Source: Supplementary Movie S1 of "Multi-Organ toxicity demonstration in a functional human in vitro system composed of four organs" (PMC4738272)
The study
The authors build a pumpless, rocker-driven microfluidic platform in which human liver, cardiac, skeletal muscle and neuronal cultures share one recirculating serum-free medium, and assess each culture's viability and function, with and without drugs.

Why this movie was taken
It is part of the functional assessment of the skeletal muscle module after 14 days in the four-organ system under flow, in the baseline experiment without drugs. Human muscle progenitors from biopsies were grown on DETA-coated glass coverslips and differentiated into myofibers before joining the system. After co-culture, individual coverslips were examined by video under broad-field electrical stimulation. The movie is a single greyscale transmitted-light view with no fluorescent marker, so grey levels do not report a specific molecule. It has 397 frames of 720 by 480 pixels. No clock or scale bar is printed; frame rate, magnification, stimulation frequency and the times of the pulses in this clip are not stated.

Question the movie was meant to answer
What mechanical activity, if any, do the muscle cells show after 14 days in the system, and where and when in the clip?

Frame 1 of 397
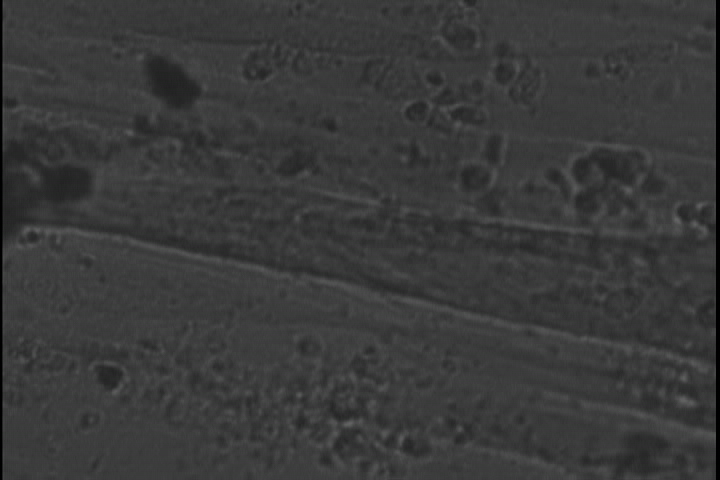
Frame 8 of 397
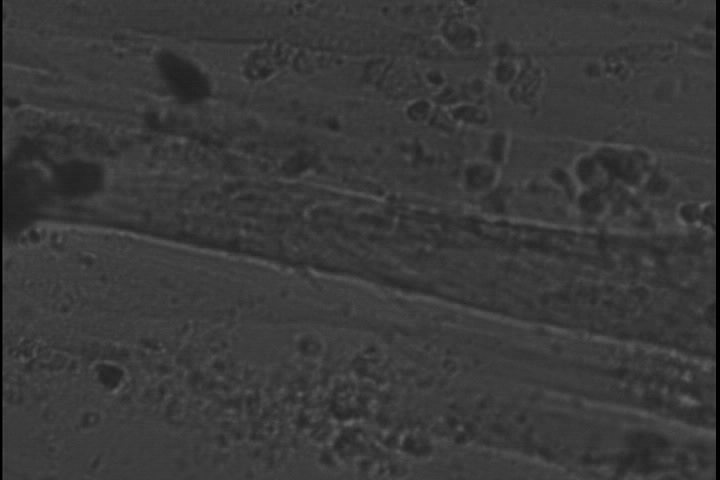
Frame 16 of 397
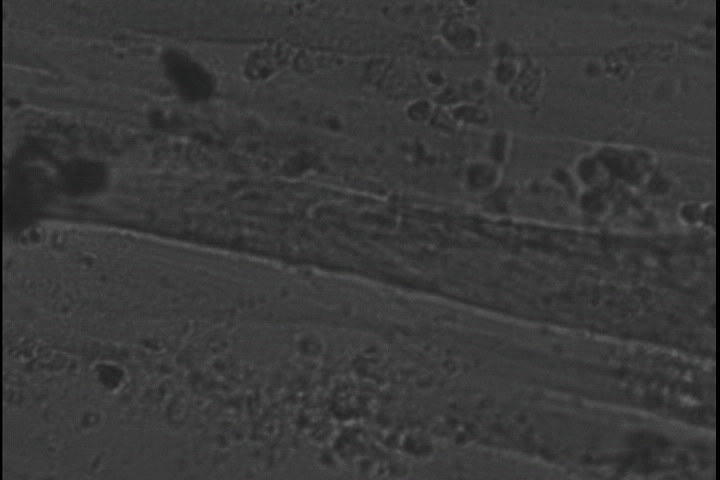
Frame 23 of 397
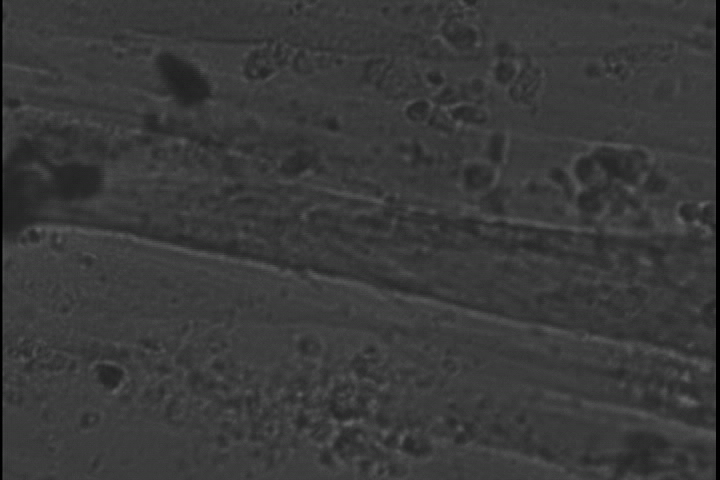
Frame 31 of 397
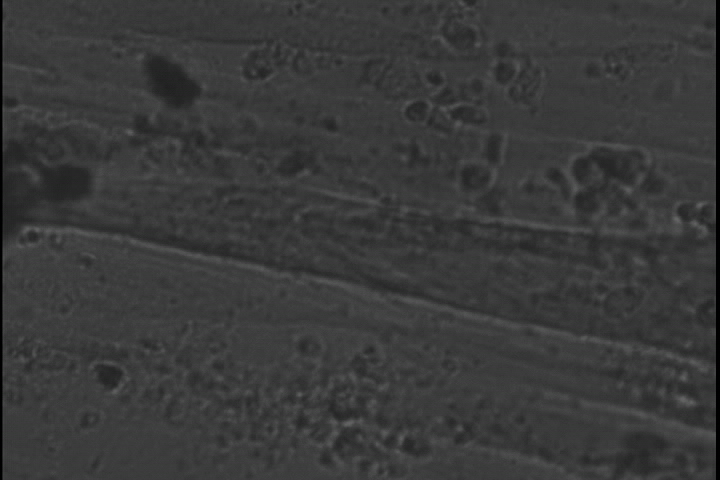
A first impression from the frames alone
A contracting fiber slides almost as a rigid unit instead of visibly shortening. Seen: near and far contents and edge travel together toward the clump-bearing end in each cycle, with little compression between them. Established: a fiber uniformly activated between fixed ends would show little net motion, whereas a weak segment in series with a stronger one is displaced or stretched. Inference: most net shortening lies outside the view, and this segment may be passive, weaker, or actively held near constant length. The displayed motion therefore proves that contraction reaches this segment, but not that its own sarcomeres shorten. This affects how displacement is read as a functional score.

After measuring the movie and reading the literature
A twitching muscle fiber slides more than shortens
In this one cultured human muscle fiber, in all 12 twitches measured, the visible stretch was carried along with less than 1 % net change in length and its far half was drawn slightly longer, so the net shortening that moved it probably lies outside the picture.

The tests that would settle the cause, tracking the whole fiber and imaging calcium or sarcomeres in it, cannot be run here. The one timing prediction I could test came out against simple towing. What follows concerns one fiber in one movie.

When a muscle fiber twitches, one expects its material to draw together. The first reader noticed that this fiber moves as a block. The pixels agree. At each of 12 complete twitches the interior jumps about 12.5 px toward the clump-bearing left end and slips back slowly, while open background moves about 1 px. Net length change over the visible stretch stays under 1 % in 12 of 12 twitches and is never a net shortening, for three lines and two trackers. The trackers are not blind: imposed uniform and uneven strains were recovered within 0.1 %.

The block is not quite rigid. The far half lengthens in 12 of 12 twitches in all six combinations, by medians of 0.7 to 2 %, and an independent optical-flow method gives about 1 %. The near half is unresolved: frame-by-frame tracking finds about 0.4 to 0.6 % shortening in 12 of 12 twitches, whereas direct matching and optical flow do not. The near end also swings about 9 px sideways against 2 px at the far end.

Most likely, net shortening lies mainly left of the view and this stretch is carried along (0.75). That location is inferred. The cause is untested: the stretch may be inactive, weaker, or active at near-constant length. Two results sit poorly with simple towing. The far part reaches half-rise about 0.2 frame early, and about 0.1 frame remains after fitting image row, although row and column cannot be cleanly separated in the fiber. And the out-of-focus clumps move further than the fiber, so an overlying or off-view driver remains possible. The far half also sharpens about 10 % at the peak, so a slight tilt may contribute to its apparent stretch.

The paper says only that cultures contract, scores contraction as yes or no, and plots no muscle displacement or strain in the text, figures and supplement I read. The concern about displacement scores therefore does not touch its readout. Unequal length change along active muscle is established: lesions in stimulated myotubes stretch while neighbours shorten (PMC4726327), and in myofibrils the same sarcomeres tend to shorten or elongate repeatedly (PMC10808998). Ten searches found no label-free strain map like this one, but it is a modest new case of known behaviour.

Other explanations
1) Uniform contraction of a very long fiber anchored left, free on the right: needs strain under about 0.2 % and more than about 6,000 px of fiber (arithmetic); the far half should not lengthen, but did in 12/12 cycles. 0.06.
2) A neighbouring, overlying or off-view fiber drags this one. For: out-of-focus clumps move further (-18 to -19 px); the upper debris band translates nearly rigidly at -7 px with strong shear. Against: adjacent in-focus tissue moves less than the fiber. Source untested. 0.2 (overlaps with the best explanation).
3) Stage or camera shift: open background about 1 px. 0.02.
4) Trackers blind to strain: excluded for uniform and split strain in synthetic frames; real frames match less well (NCC 0.56-0.90), so near-half strain below about 0.8 % is unresolved.
5) Tilt or vertical motion hides shortening or mimics far-half stretch: background and near-half sharpness steady, far half sharper by about 10 % at peak; single focal plane, not excluded. 0.12.

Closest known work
Nearest: PMC4726327 (opened): stimulated C2C12 myotubes; sarcomeric lesions lengthen passively while neighbouring sarcomeres shorten; substrate-attached myotubes 'do not shorten across their entire length'. Same: unequal length change along a cultured myotube. Differs: micrometre lesions, Z-disc marker, tetanus; here a field-wide segment, label-free, repeated twitches.
PMC10808998 (opened): in rabbit myofibrils some sarcomeres shorten and others elongate, mostly the same ones on repeated activation. Same principle, other scale.
PMC6189036 (opened): sarcomere-length dispersion grows on activation in whole mouse muscle.
PMC11371365 (opened): human myotube videos scored 0-3 by 'partial' or 'complete' structure movement; passages read do not separate translation from strain.
PMC12820078 (opened) impedance beat amplitude; PMC9395423 (opened): no strain map in passages read.
Left as new: only the numbers for one human fiber: large travel with under 1 % net strain and a lengthened far half.

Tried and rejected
Clumps and debris as strain gauge (near -18 to -19 px, right debris -8 px): other depths or layers, rejected. Rise-phase compression (-0.2 %) as a contraction wave: confounded with row-dependent timing, not claimed. Near-half shortening: one tracker of three methods, not claimed and not excluded. Three-segment strains: window-dependent for near and middle. My first draft said ten searches had been made; it was nine then, ten now.

